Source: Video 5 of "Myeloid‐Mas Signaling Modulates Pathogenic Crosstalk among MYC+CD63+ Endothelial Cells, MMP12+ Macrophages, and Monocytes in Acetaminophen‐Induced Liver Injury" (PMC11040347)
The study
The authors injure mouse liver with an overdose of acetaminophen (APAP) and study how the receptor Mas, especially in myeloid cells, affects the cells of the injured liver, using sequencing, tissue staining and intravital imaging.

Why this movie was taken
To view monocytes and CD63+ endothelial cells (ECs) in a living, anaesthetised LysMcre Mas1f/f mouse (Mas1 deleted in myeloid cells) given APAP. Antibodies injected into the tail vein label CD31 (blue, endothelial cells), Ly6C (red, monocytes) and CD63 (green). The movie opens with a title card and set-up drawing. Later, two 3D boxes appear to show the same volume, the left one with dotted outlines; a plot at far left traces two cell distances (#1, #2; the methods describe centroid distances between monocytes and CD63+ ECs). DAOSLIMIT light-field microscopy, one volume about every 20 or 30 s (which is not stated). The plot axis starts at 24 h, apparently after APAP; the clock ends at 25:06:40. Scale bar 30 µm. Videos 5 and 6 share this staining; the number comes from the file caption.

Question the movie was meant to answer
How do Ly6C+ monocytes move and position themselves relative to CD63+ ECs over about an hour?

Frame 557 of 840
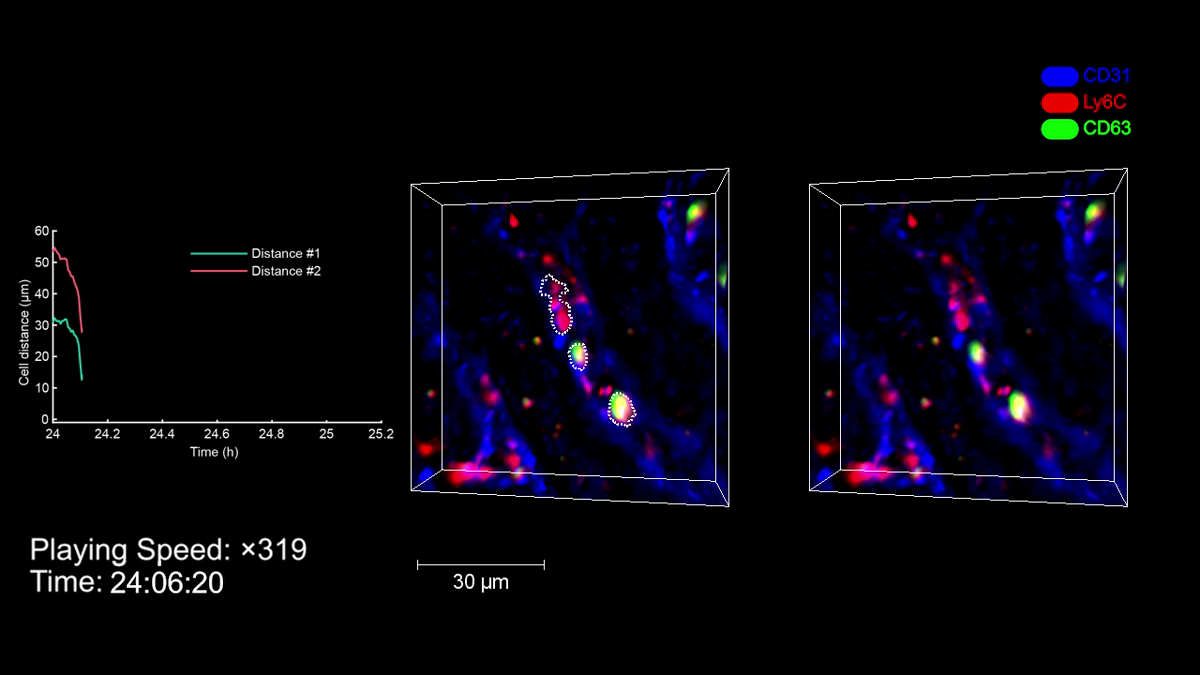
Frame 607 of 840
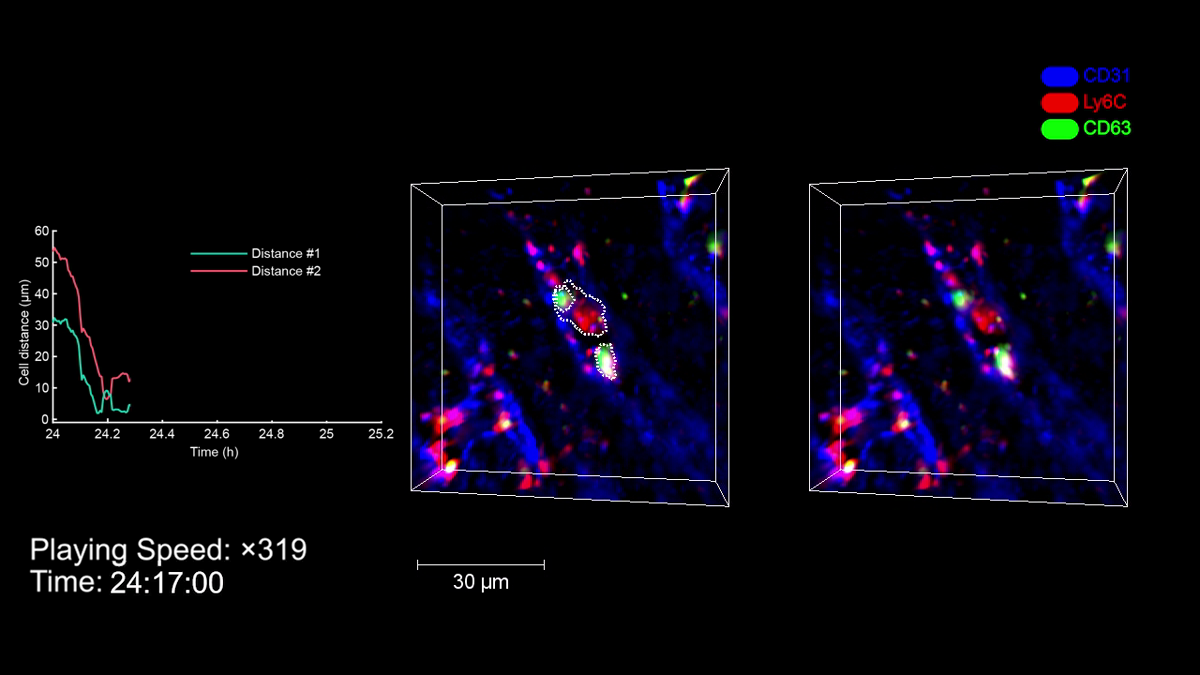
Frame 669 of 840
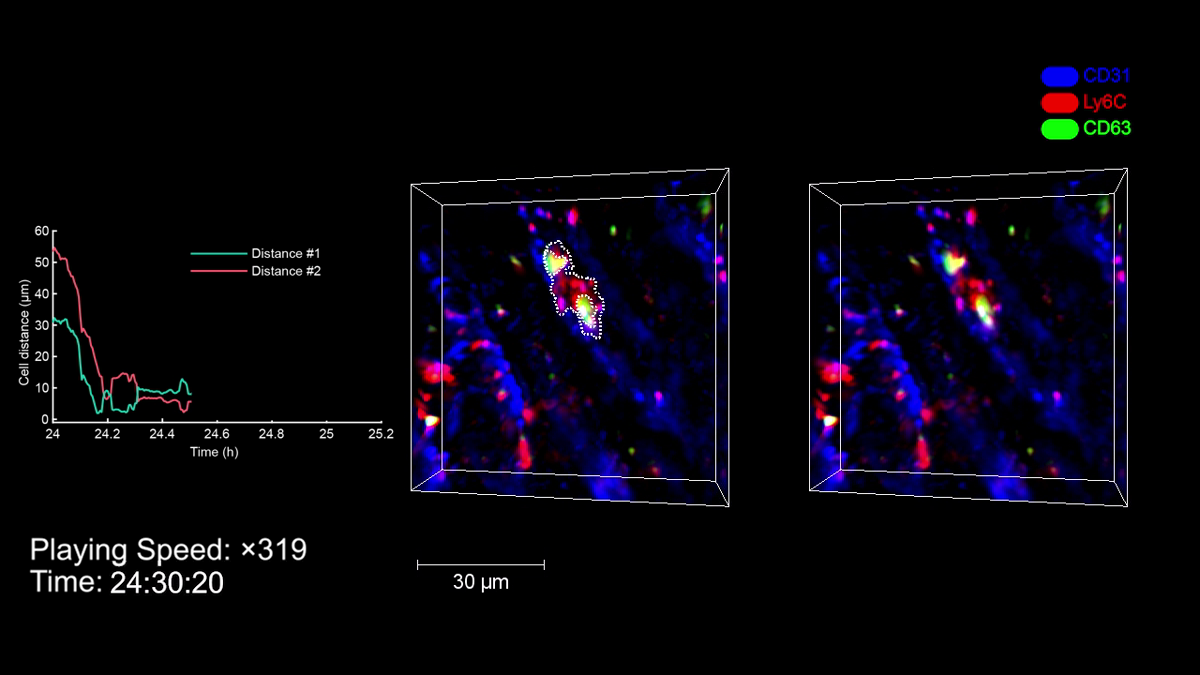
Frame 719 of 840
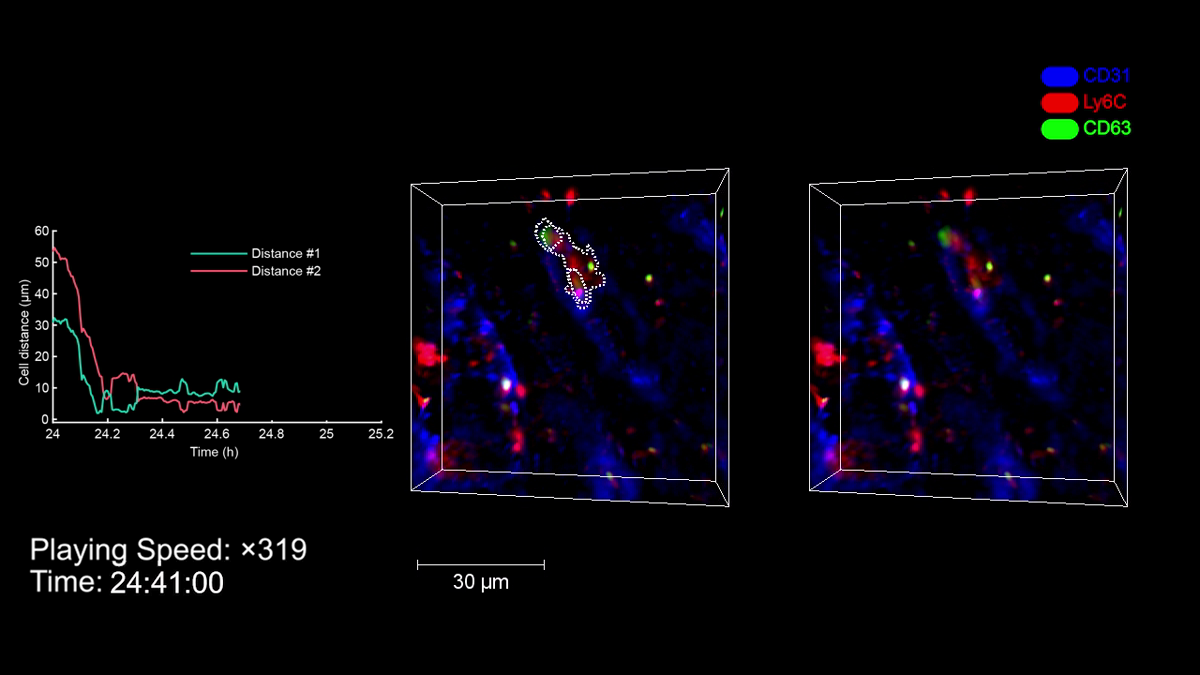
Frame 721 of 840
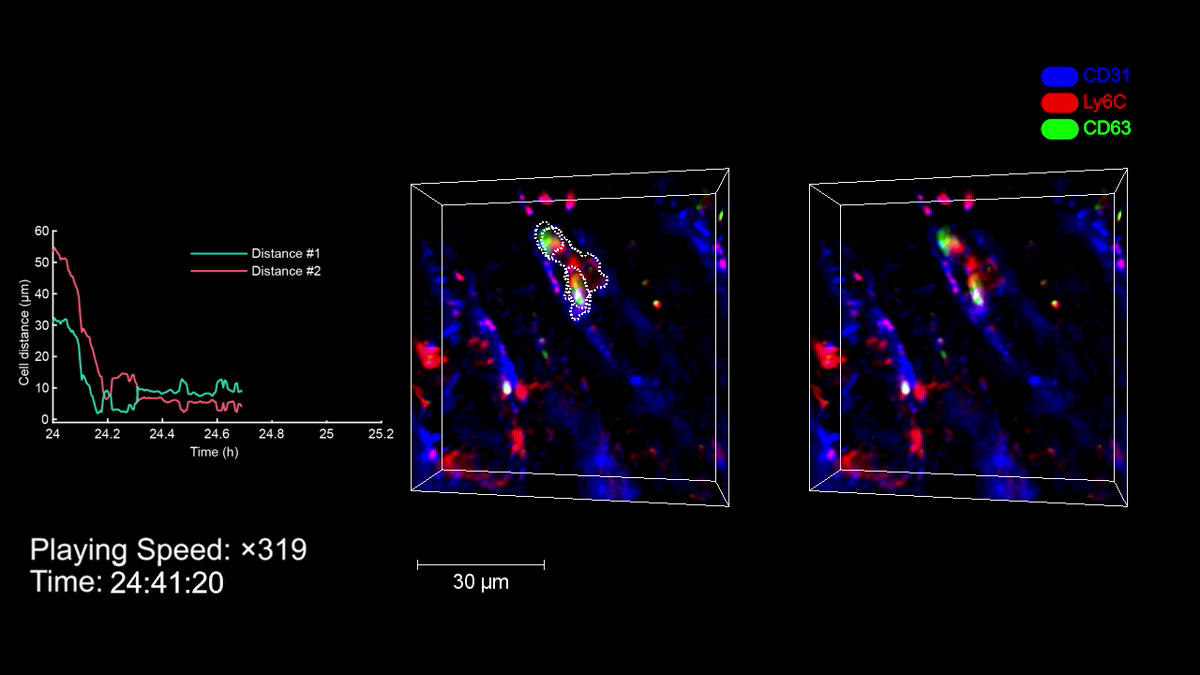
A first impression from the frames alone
The two CD63+ bodies called endothelial cells draw together in steps, from about 23 to 9 µm. Seen: the two bodies are about 23 µm apart at 24:00, about 16 µm by 24:06, steady to about 24:17, about 13 µm near 24:30, and about 9-10 µm at the end, when they lie almost end to end. The monocyte approaches during the first step and spans both bodies during much of the later closing. Knowledge: endothelial cells in an intact sinusoid usually keep their neighbours, so more than halving a centre distance in an hour is unexpected without tissue deformation. Inference: local sinusoid shortening or buckling, stellate-cell contraction, endothelial retraction, pulling by the attached monocyte, or mobile CD63+ bodies that are not endothelial. The plotted monocyte distances do not show this convergence.

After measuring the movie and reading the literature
Two supposed vessel-wall cells close in together
In one injured mouse liver, one pair of bright bodies that the authors call blood-vessel lining cells went from about 22 to about 9-11 µm apart in an hour, more than marks on the same vessel shortened, but what the bodies are and what moved them was not tested.

Video 5 follows a monocyte meeting two bright CD63+ bodies in one liver sinusoid, 24-25 h after acetaminophen. The paper calls the bodies endothelial cells. What follows concerns this one pair; identity and cause could not be tested, because the movie has no lineage marker and the raw volumes are not available.

What is seen. The spacing falls from 23.4 µm to about 16 by 24:06, rebounds to nearly 18, falls to 13, rebounds to nearly 16, then declines to 8.3-8.8 µm. It is not a trick of viewing angle. The movie shows the same hour under two cameras, so depth can be recovered: 21.8, 15.5 and 11.0 µm at 24:00, 24:16 and 24:50; the 24:58 estimate is loose. The volume is only 15 µm deep. The authors' own distances also require the pair to be at least 22 µm apart at first and at most about 14 later. Contrary to the first reader, their plot does contain the convergence.

Does the wall shorten too? The field slides by about 33 µm and compresses about 11%. In 3 of 3 closing periods, marks on the same sinusoid show near-zero strain while the pair shortens by 20-24%. Between periods the pair shifts about 5 µm along its sinusoid without closing, on only four tracks. Against this, in the first step the dots lying between the bodies appear to close with them, neighbouring tissue is compressed in two windows, and the tightest local fit was too noisy to use. The marks are few, correlated and unidentified.

The monocyte is an unlikely motor for the largest step: at 24:06 its plotted centre is still about 22 and 38 µm from the bodies. It spans both later, so a late contribution remains open.

My reading (inference, about 50%) is that the bodies move partly independently of the wall. Compact size and changing colour would suit leukocytes, Kupffer-type cells or platelet clumps; platelets collect in acetaminophen-injured liver (opened). None is shown. Local wall shortening (28%) and genuinely moving endothelial cells (about 10-12%) stay open.

The effect did not repeat: 0 of 2 CD63+ pairs in Video 6 converge, though they are a weak control. Fig. 6A shows the pair closer in stills and plots only monocyte distances; Fig. S22A shows Video 6. Fig. 1H and other figures were not opened. The movie's #1 and #2 arrows appear swapped relative to Fig. 6A. For this pair, the monocyte distances were measured to targets that were themselves moving relative to each other.

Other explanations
1. Local shortening or buckling of the segment between the bodies (stellate-cell contraction, endothelial retraction, settling): about 0.28. For: points a and b above. Against: near-zero same-sinusoid strain in 3 of 3 closing periods; joint 5 µm shift. The mechanism is untested.
2. True CD63+ endothelial cells migrating or retracting within the wall: about 0.12. For: authors' label, CD31 signal on the bodies. Against: compact shape, joint shift; no marker test.
3. Monocyte pulling as the main cause: about 0.06. Against: the largest step (23 to 16 µm) is complete at 24:06, when the plotted monocyte centroid is still about 22 and 38 µm from the bodies. For: the monocyte does span both during the later closing, so a late contribution is open; centroid distance does not exclude a thin process.
4. Projection, tilt, clipping or tracking error: about 0.04. Against: triangulation, depth limit and the authors' distances agree. For: corners were read by hand and the lower body starts near the box edge, although the unclipped full volume agrees.

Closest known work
Nearest opened: PMC11040347 (source): same pair, only monocyte distances; new here is the pair distance and its comparison with wall marks. PMC7176690 (opened at passages): platelets sequester on macrophages in acetaminophen-injured mouse liver; makes platelet clumps a candidate identity, but uses fixed tissue, no pair tracking, no CD63. Not opened, abstracts only: PMC6037710 (platelet panel includes CD31 and CD63), PMC5585239 (iNKT cells crawl in liver sinusoids), PMC2410261 (sinusoidal endothelial injury after acetaminophen). Six searches returned no converging CD63+ endothelial cells; this is a limited title and abstract search.

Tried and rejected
Projection artefact: rejected. Whole-field compression as full cause: rejected, about 11% against 65%. Affine fit within 60 px: uninformative (0.72, CI 0.21-1.31), so local shortening was not rejected by it. Raw kymograph suggested all traces converge; in the pair-centred frame downstream streaks stay parallel while upstream dots close in part. Monocyte pulling for the first step: unlikely; for later steps: not rejected. Repeat in Video 6: not seen, 0 of 2.

